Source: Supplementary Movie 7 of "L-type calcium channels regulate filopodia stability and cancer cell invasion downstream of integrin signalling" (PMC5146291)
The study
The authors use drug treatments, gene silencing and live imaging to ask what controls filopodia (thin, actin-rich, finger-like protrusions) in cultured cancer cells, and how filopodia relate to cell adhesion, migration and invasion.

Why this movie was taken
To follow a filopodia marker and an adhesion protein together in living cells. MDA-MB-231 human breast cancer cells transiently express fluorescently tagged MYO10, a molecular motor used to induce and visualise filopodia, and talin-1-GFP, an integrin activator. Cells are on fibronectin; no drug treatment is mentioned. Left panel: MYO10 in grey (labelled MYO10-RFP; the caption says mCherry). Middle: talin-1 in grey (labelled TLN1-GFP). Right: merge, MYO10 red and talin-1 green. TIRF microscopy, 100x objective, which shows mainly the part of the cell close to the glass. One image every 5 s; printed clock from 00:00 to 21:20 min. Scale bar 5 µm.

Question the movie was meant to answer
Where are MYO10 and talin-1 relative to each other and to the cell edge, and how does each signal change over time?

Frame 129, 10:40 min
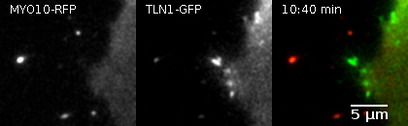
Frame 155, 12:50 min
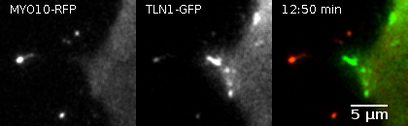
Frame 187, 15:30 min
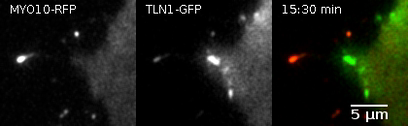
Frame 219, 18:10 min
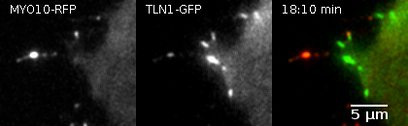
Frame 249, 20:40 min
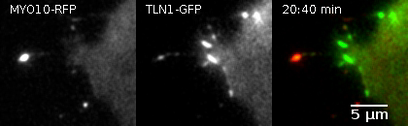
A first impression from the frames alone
Repeated slow inward drift and fast return of the MYO10 cluster within a lasting filopodium. Seen: MYO10 shifts about 1.5 to 2.6 µm inward over roughly 30 to 45 s (13:20 to 14:05, 17:15 to 17:45, and similar episodes near 12:10 and 15:00), leaves a weak distal signal, then is back at the tip within about 10 s (14:20, 18:20). At 18:15 the bright cluster itself lies partway back while a small distal punctum is still present, so at least that return may be the cluster moving outward as a unit rather than the tip filling with fresh motors. Inference: a sawtooth switch between being carried back with actin and collective motor-driven advance, possibly set by loss and regain of tip anchorage. The slow phase is about 50 to 60 nm/s from these distances. Bending or movement within the TIRF field remains possible.

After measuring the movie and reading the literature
Filopodium tip motor cluster hops in and back
In one long finger of a cancer cell, the bright clump of the motor MYO10 at the tip left it six times in 21 minutes, by about 2 µm (once about 7 µm), and each time signal returned to the same tip spot, but the inward trips were not consistently slower than the returns.

What cannot be tested comes first: the movie has no actin or membrane marker and one image per 5 s, so the cause of the movement is inferred. All main counts come from one filopodium of one cell.

A filopodium's tip normally holds a bright cluster of MYO10, a motor that walks towards the tip. In the longest filopodium here the cluster left the tip six times, five times by 1.5-2.8 µm and once by about 7 µm. In 6 of 6 excursions the tip signal came back within 0.31 µm of its earlier place, and in 6 of 6 some MYO10 stayed at the tip, above off-axis background. Tip and inner signals trade off (r = -0.88) while their sum changes little. Talin follows, and its ratio to MYO10 changes over time, so constant bleed-through is not enough to explain it. A neighbouring spot moves about half a pixel, against 13.

The claimed rhythm, slow inward drift and fast return, does not hold. Three inward movements include jumps of 1.0-1.3 µm in 5 s, followed by waiting; others are gradual. Three returns are quick, two are slow exchanges between two spots. Step sizes in the two directions do not differ (p = 0.30, weak test). The quoted 50-60 nm/s averages jump and wait. A fixed inner stopping place holds in four of six excursions only.

I prefer loss of hold at the tip, quick recoil or pulling, and return along a remaining track. The fastest return, about 800 nm/s, is near published MYO10 speeds, but it is one event and its identity is assumed. Twisting or re-extension of the actin core inside a membrane tether is not excluded.

Elsewhere, one spot in a DMSO-treated cell made two such excursions and one spot in an amlodipine-treated cell probably one. Felodipine gave none accepted, and most hits in Movie 3 were not viewed. The search misses short events.

The paper says talin moves with MYO10 along shafts. Fig. 8b includes displaced frames but points elsewhere; Figs 4 and 5 do not show it. The nearest paper read, PMC6689027, reports slower, partial, bead-triggered loss and recovery; PMC11527427 a snap without return. What remains is spontaneous, repeated, nearly whole departure and return: a new case of a known kind, within a limited search.

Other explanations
1. Actin core twisting, buckling or partial retraction inside a membrane tether that later re-extends, carrying the cluster passively (27%). For: shaft coiling, shortening and pulling are documented (PMC8960877); a Myo10 'snap' is described (PMC11527427). Against: cluster stays on the resting path with a distal remnant; a return of about 800 nm/s is fast beside mean growth of 67 nm/s (PMC6689027). Not excluded without actin.
2. Motors redistributing between tip and an inner site rather than a moving body (13%). For: two-spot exchange at 148-151 and 180-183. Against: single intermediate bright body at 61-66 and 220.
3. Steady retrograde flow then motor advance, as written (6%). Published inward speeds 31 nm/s (control), 84 nm/s (SMIFH2), 150 +/- 131 nm/s in pulled tethers, so the smaller jumps are not wholly outside flow. Against: jump then near-zero creep.
4. Swinging, focus, stage artefact or a second overlapping filopodium (4%). Against: fixed path, stable neighbour, near-constant sum. A real swing exists in Movie 4.
Talin bleed-through: the talin/MYO10 ratio in unclipped pixels rises from 0.07 (frames 1-50) to 0.17-0.20 later at this tip, so constant bleed-through alone does not explain the late talin signal; mCherry bleaching, display scaling or clipping could still contribute.

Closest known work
Nearest: PMC6689027 (passages read): part of the tip myosin X moves back transiently at 31 nm/s after bead attachment, and tip amount is restored over minutes; patches move inward, also in some control filopodia. Same: loss and recovery at a lasting tip. Differs: slower, partial, bead-triggered.
PMC11527427 (passages read): a Myo10 punctum 'snaps' inward, coiling or buckling suggested; wide speed ranges. Differs: no return to the tip.
PMC5651867 (passages read): extension cycles after tip retraction, with direction change. Differs: the filopodium itself retracts and re-extends elsewhere.
PMC5077179 (passages read): single Myo10 molecules go tipwards at 0.9-1.4 µm/s, stall and move back and forth. Differs: single molecules.
PMC8960877 (passages read): shaft twisting, buckling, pulling. Differs: no tip-cluster return.
PMC8456781 (abstract only): talin and MYO10 at tips.
Memory only, untested: forward and rearward GFP-Myo10 movement in filopodia, early 2000s.
Left as new: nearly whole, spontaneous, repeated departure and return of a tip cluster to one spot.

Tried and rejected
Slow-in/fast-out asymmetry: p = 0.30, abrupt inward steps present. One fixed inner station: holds in 4 of 6 only. Rigid-unit return in all events: contradicted by two exchanges. Repeated frames and drift: none of note. Pure constant bleed-through: unlikely, ratio changes about 2-3 fold; the same ratio at a neighbouring upper spot was contaminated by talin adhesions and is not used. Automatic search: on the main movie it found three large events and missed three shorter ones, with false hits elsewhere, so its counts are not frequencies and its misses are not absence. First script failed.

